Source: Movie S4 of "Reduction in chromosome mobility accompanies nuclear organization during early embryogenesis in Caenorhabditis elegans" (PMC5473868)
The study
The authors tag a pair of homologous chromosomal loci in live embryos, track them in 3D in interphase nuclei at several stages from 2 to 48 cells, and use the distance between the two spots to quantify locus position and mobility.

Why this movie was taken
It is the representative 48-cell-stage example, the latest stage in the tracking set (Movies S1-S3 show the 2-, 4- and 8-cell stages). Untreated embryo with lacO repeats inserted in the genome, expressing GFP::LacI (green), which binds lacO; two spots are expected per nucleus. White dots are the tracked lacO spots and lines are their trajectories; the meaning of the line colours is not stated. The lines already appear in the first frame. The nuclear centre is not marked at this stage. Single panel; spinning-disk confocal, nine z-planes at 1 µm intervals, every 20 s; clock in min:sec, 00:00 to 08:00. Scale bar 5 µm. Which of the two lacO strains (AV221 or CAL0872) is shown is not stated.

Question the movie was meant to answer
How do the paired lacO spots move within nuclei at the 48-cell stage, and how does the distance between them change over time?

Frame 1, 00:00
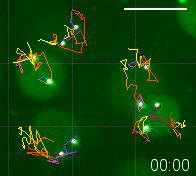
These are interphase nuclei of a 48-cell *C. elegans* embryo, each carrying a lacO array at the same site on two homologous chromosomes. GFP::LacI binds the repeats and marks each locus as a spot, while the unbound protein fills the nucleoplasm and reveals the nucleus as a haze roughly 4 µm across. Each locus is a segment of a chromatin polymer: thermal and ATP-dependent forces jostle it, while its chromosome, crowding and any attachment to the nuclear envelope restrain it. The true 3D distance between homologues is unaffected by drift or rotation of a rigid nucleus, so it is a cleaner readout of chromatin mobility than either path alone. The projected distance seen here loses part of that advantage, because a nucleus that tilts in depth changes it.

Five pairs are tracked. The homologues are separate in all of them, from about 1.4 to 3 µm apart in projection, so none is closely paired at this moment; depth differences could make the true distances larger. The haze outlines four of the nuclei. It is brightest in the two smaller ones, the left-hand and lower-right nuclei (about 3.5 µm), dimmer in the lower-left and upper-right nuclei (about 4.4 µm), and barely visible around the topmost pair. Depth could explain this, as could differing amounts of imported LacI if neighbouring cells are at different points in interphase. The paths are already drawn, so they cannot yet be read as movement; the coming frames must show how far each locus wanders and whether the pairs keep their spacing.

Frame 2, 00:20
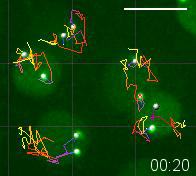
The loci are jostling on top of movements of their whole nuclei, and the pairs separate the two to different degrees. In the left-hand nucleus the homologues shift the same way by about 0.9 and 0.6 µm and their projected spacing stays near 2.3 µm, while the LacI haze moves that way by only about 0.4 µm. Nuclear displacement, probably driven by cytoskeletal forces or cell rearrangement, therefore accounts for part of the shift, and chromatin motion or a small rotation for the rest. The lower-left haze moves the opposite way, so the nuclei are moving individually and not as one drifting field.

In the lower-left pair one locus travels about 1.2 µm and its partner about 0.6 µm, yet their spacing barely changes (about 1.4 to 1.3 µm) while the line between them swings by roughly 45°. Nuclear rotation or independent locus movement could each do this. The topmost pair gives the clearest relative change, narrowing from about 1.7 to 1.0 µm, although a change in depth could mimic approach. The lower-right pair closes by about 0.3 µm and the upper-right pair hardly at all. One 20 s step cannot distinguish random, constrained fluctuation from directed homologue approach.

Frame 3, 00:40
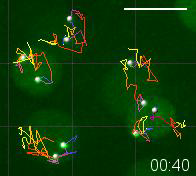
The homologues are fluctuating rather than steadily pairing: the approach seen a step earlier has reversed in two nuclei. The topmost pair re-opens from about 1.0 to 1.7 µm, back to its starting separation. In the lower-right nucleus one locus moves about 1.3 µm toward the edge of the LacI haze while its partner moves only about 0.3 µm, taking their spacing from about 1.8 to 2.4 µm. The haze also shifts that way, by about 0.6 µm, so nuclear drift adds to this large step and rotation may too. The upper-right pair, which had hardly changed, now widens from about 2.9 to 3.4 µm.

The lower-left homologues sweep together by about 1.3 and 1.7 µm, yet end only slightly closer, at about 1.1 µm. Their nucleus moves the same way by only about 0.6 µm, so it probably also rotated, carrying both loci. The left-hand pair narrows only modestly, to about 2.1 µm. Reversals this fast fit tethered chromatin being jostled, although the projection could still hide depth changes.

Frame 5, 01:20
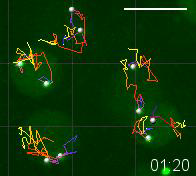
The homologues keep changing separation without any common drive toward pairing, and some of their largest steps prove reversible. In the lower-right nucleus, the locus that had jumped toward the edge of the LacI haze springs back, closing the pair from about 2.4 to 1.7 µm. Both loci then shift the same way, ending about 1.5 µm apart. Recoil within 20 s suits tethered, confined chromatin, and the haze moves back by about 0.4 µm, so nuclear movement contributes.

Shared movement of the two homologues is prominent in two other nuclei. The topmost pair narrows to about 1.4 µm, then both loci move together by over 1 µm and re-open to 1.8 µm. The lower-left pair shifts and swings by roughly 35° but stays near 1.1 µm, strengthening the case for rotation of the whole nucleus.

The left-hand pair spreads from about 2.1 to 2.6 µm, one locus first moving about 1 µm while its partner stays almost still. The upper-right pair has widened slowly to 3.5-3.6 µm. That is about four-fifths of the width of its nucleus, so the envelope probably leaves little room for further separation. The haze has already lost nearly half its strength in every nucleus and outside them too, which points to bleaching and not to leakage from nuclei entering mitosis.

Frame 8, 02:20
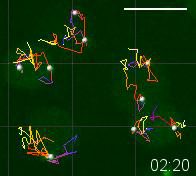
The homologues now diverge in fate from nucleus to nucleus, which argues against a shared pairing drive. In the lower-left pair, spacing holds near 1.1 µm at 01:40, falls to about 0.4 µm at 02:00, and by 02:20 the two markers overlap as one. This is the closest approach so far, but one locus could lie above the other, so contact or pairing is not shown; it must persist to mean more than a chance encounter.

The lower-right nucleus probably rotates. Its pair first widens to 2.1 µm, then in one step both loci move about 1.6 µm in opposite directions around an almost fixed midpoint, reaching 3.2 µm. Rotation that also brings the pair into the image plane would explain much of that widening. The left-hand pair swings by roughly 35° while narrowing only to 2.4 µm, again suggesting rotation.

The upper-right pair retreats to 2.9 µm, consistent with confinement, and the topmost fluctuates: 2.8, 1.6, then 2.3 µm.

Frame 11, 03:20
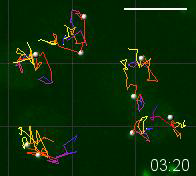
The homologues' closest encounter has proved transient. In the lower-left nucleus the overlapping loci are already about 0.8 µm apart at 02:40 and reach 1.2 µm by 03:20. Both also keep travelling the way they were already heading, their midpoint shifting about 1.2 µm in the first 20 s. The LacI haze moves only about half as far, so the pair is sweeping across its nucleus and rotation probably contributes as well as displacement. This weakens stable pairing and fits a chance meeting or one locus passing above the other.

The left-hand pair instead converges, from 2.5 to 1.9 and then 1.5 µm, and only one marker is visible at 03:20. The loci may overlap in projection, but a missed detection would look the same, so contact is not established. Their nucleus shifts about 0.7 µm in the first step, which explains part of the large moves both loci make then.

The lower-right pair holds at 3.2-3.4 µm while its axis tilts by about 20°. Both loci may turn with the nucleus, which fits the rotation proposed earlier. The upper-right pair reaches 3.6 µm again, then retreats to 3.1-3.2, as expected if nuclear size limits separation. The topmost narrows to 2.0 before widening to 2.9 µm.

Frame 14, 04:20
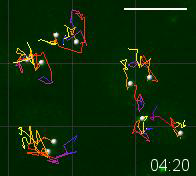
Nuclear rotation remains a likely contributor to the homologues' largest moves, because the LacI haze, now faint but still outlining four nuclei, shifts much less than the loci do. The topmost pair swings sharply: both loci move about 2 µm in 20 s and their axis turns by about 75°, then continues the same way while spacing falls from 2.9 to 1.7 µm. In the lower-right nucleus spacing stays between 3.0 and 3.6 µm while the pair's axis turns by about 45° in a minute, back against its previous tilt. A nucleus turning as a unit would do this, but three steps in the same direction could also arise by chance from independent jostling.

The upper-right pair gives the largest approach, from 3.1 to 1.7 and then 1.1 µm, before re-opening to 1.6. One locus travels about 2.3 µm in the first step and its partner only 1.0 µm, far more unequal than simple displacement would give. The axis turns by about 65°, so tilting in depth could account for part of the closure.

The left-hand homologues are distinct again, about 1.1 µm apart, so their apparent merger did not last. The lower-left pair dips to 0.6 µm, re-opens, and sweeps about 1.5 µm together while its nucleus moves only about 0.4 µm. Its nucleus has probably rolled, carrying both loci across it.

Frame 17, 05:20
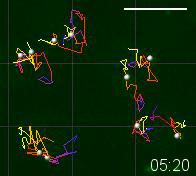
The pairs keep turning and changing spacing, but neither the turning nor the spacing follows a common course. In the lower-left nucleus the homologues stay about 0.7-0.9 µm apart as their axis turns the same way at every step, by roughly 80° in a minute. This suggests another nuclear rotation, although at such short spacing small independent jostles could also swing the axis.

The lower-right pair has stopped its earlier turn and swung back by about 10°, with its loci still 3.2-3.6 µm apart. Any rotation of its nucleus is therefore probably episodic, perhaps driven by fluctuating cytoskeletal forces.

The upper-right pair recovers from 1.6 to about 2.4 µm, mainly because one locus travels 1.5 µm and its partner 0.6 µm, so its deep approach did not lead to pairing. The left-hand pair opens to 1.7 µm, then closes to 0.9 µm. The topmost fluctuates only between about 1.4 and 1.7 µm. A sixth pair is marked at 04:40 only, near the nucleus at the edge of the field and about 1.6 µm apart; a single time point says nothing about its movement, but those homologues too are separate.

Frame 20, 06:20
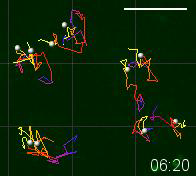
The lower-left homologues make the clearest shared movement: both sweep about 2 µm in one 20 s step and then return by 1.1-1.4 µm. Their spacing reaches only 1.1 µm before settling near 0.6 µm. What remains of the LacI haze suggests that the nucleus itself shifts out and back by only about half a micrometre, so the pair swings across its nucleus. A brief roll of the nucleus, probably driven by cytoskeletal forces, would carry both loci this way; joint motion of a chromatin region holding both homologues is also possible.

In the lower-right nucleus the pair's axis keeps swinging back, by about 30° over the minute, undoing much of its earlier turn. If the nucleus is rotating, it does so reversibly rather than continuously. Projected spacing alternates between about 3.3 and 2.6 µm, so tilt in depth may also be changing.

The left-hand homologues come within about 0.4 µm but are 1.2 µm apart 20 s later, another encounter that does not hold. The upper-right pair closes from 2.4 to 1.4 µm and stays near 1.5, while the topmost widens to 2.6 and returns to 1.9 µm. In these nuclei the homologues mostly move separately, and the pairs still show no common approach.

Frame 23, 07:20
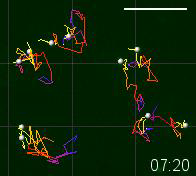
The homologues approach and part again in two nuclei, so close encounters still look like chance meetings within a confined space. The upper-right pair closes from about 1.5 to 0.75 µm at 07:00, its nearest approach so far, then both loci move apart to 1.6 µm in 20 s. The left-hand pair likewise narrows to about 0.6 µm and re-opens to 1.1 µm as its axis swings sharply. Tilting in depth could mimic part of either closure.

The topmost pair gives a better candidate for chromatin motion: one locus travels about 1 µm while its partner makes a small excursion and returns, leaving them 1.5 µm apart.

The lower-right nucleus probably reverses its turn once more. Its axis swings about 30° while spacing stays near 3.0 µm, supporting back-and-forth rotation. The lower-left homologues drift about 1.3 µm together, then stop; their axis first turns by nearly 70° as they open from 0.6 to 0.9 µm.

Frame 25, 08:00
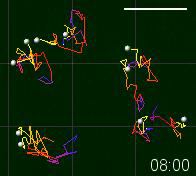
The homologues end the recording separate in all five nuclei, with no lasting pairing over eight minutes. The left-hand pair widens from about 1.1 to 2.0 µm in alternating steps: one locus shifts about 0.5 µm, then its partner about 0.9 µm while the first barely moves. Independent chromatin motion fits this better than simple displacement of the whole nucleus. The topmost pair also opens, from about 1.5 to 2.3 µm.

The upper-right loci first step in opposite directions, and their axis turns by about 60° overall while spacing stays near 1.4-1.7 µm, as rotation would produce, though independent steps could too. The lower-right axis swings back by about 15-20° at 3.1-3.5 µm, and the lower-left loci again shift together.

Since the start, two pairs have widened and three narrowed. Over the whole recording the two homologues' steps are strongly aligned only in the lower-left nucleus. In three others they are nearly unrelated, and in the lower-right nucleus they tend to oppose each other, as rotation about a point between them would produce. Loci wandering within a confined nucleus, with some nuclear displacement and probably rotation, remains the simplest reading.

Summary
Each locus is a segment of chromatin, jostled by thermal and ATP-dependent forces, restrained by its chromosome and the envelope, and carried along as the nucleus moves or turns. GFP::LacI bound to lacO marks the two homologous copies. At 00:00 all five pairs are separate, by about 1.4-3 µm in projection, in nuclei roughly 3.5-4.5 µm across.

Over eight minutes the pairs fluctuate without a shared direction. The lower-left homologues overlap at 02:20 but are 1.2 µm apart by 03:20. The upper-right pair spans about 3.6 µm (01:20 and 03:00) to 0.75 µm (07:00). From 02:20 the lower-right pair stays about 2.5-3.6 µm apart while its axis swings back and forth by 20-45°, probably through nuclear rotation. Nuclei also shift individually, by roughly 0.3-0.4 µm per 20 s while their haze can be followed, less than the 0.6-0.9 µm their loci typically move. The lower-left pair's shared sweeps greatly exceed its nucleus's displacement, so rotation probably carries it. By 08:00 all pairs are separate, at about 0.9-3.5 µm. Confined chromatin wandering plus nuclear displacement and rotation explains this most simply.

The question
Partly answered. The loci move in irregular, often reversible steps. The two homologues move together consistently only in the lower-left nucleus; elsewhere their steps are nearly unrelated, or opposed in the lower-right one. Homologue distance fluctuates, with close encounters that do not last (02:20 to 03:20; 07:00 to 07:20). Comparing 00:00 with 08:00, the topmost and lower-right pairs have widened, the lower-left and upper-right pairs have narrowed, and the left-hand pair is only slightly closer.

Five pairs show no common approach, but cannot exclude slow or rare pairing. The lack of pairing agrees with fixed *C. elegans* embryos, where homologous chromosome V regions lie about 2.5 µm apart on average and rarely align [PMC10941459]. The projection hides depth, so my distances are minimum estimates, and tilting can mimic approach; true 3D distance would be immune to rigid rotation. The authors' 3D tracks are needed to quantify mobility, and Movies S1-S3 to show whether it changes with development.

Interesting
1. Nuclei differ persistently: after 02:20 the lower-right homologues stay far apart and the lower-left ones mostly within about 1.2 µm. Cell identity, time since mitosis or inherited chromosome position could explain this. Confidence is moderate for the difference, low for the cause. Test: lineage-resolved 3D tracking from mitotic exit.

2. Nuclei move in different directions. By about 05:00 the left-hand nucleus has shifted roughly 2 µm and the lower-left and upper-right ones over 1 µm, while the lower-right nucleus has moved about 1 µm another way. The lower-left pair's midpoint shifts about 4 µm by 08:00, most of it probably movement within the nucleus. Cell rearrangement around gastrulation could move the nuclei, as could cytoskeletal pulling or embryo rotation. Confidence is high that simple stage drift is insufficient, low for the cause. Test: label membranes and nuclear envelopes, then perturb actomyosin or microtubules.

3. The nucleoplasmic LacI haze falls to about half by 01:20 and about a quarter to a third by 03:20, yet four round nuclei can still be made out until about 05:00. Bleaching explains this best: the background fades in parallel, and signal fades in Movies S1 and S3 too. The persisting outlines argue against envelope breakdown in those four nuclei up to that time; later interphase status cannot be checked. Confidence is high for fading and bleaching. Test: lower exposure, with histone and lamin markers.

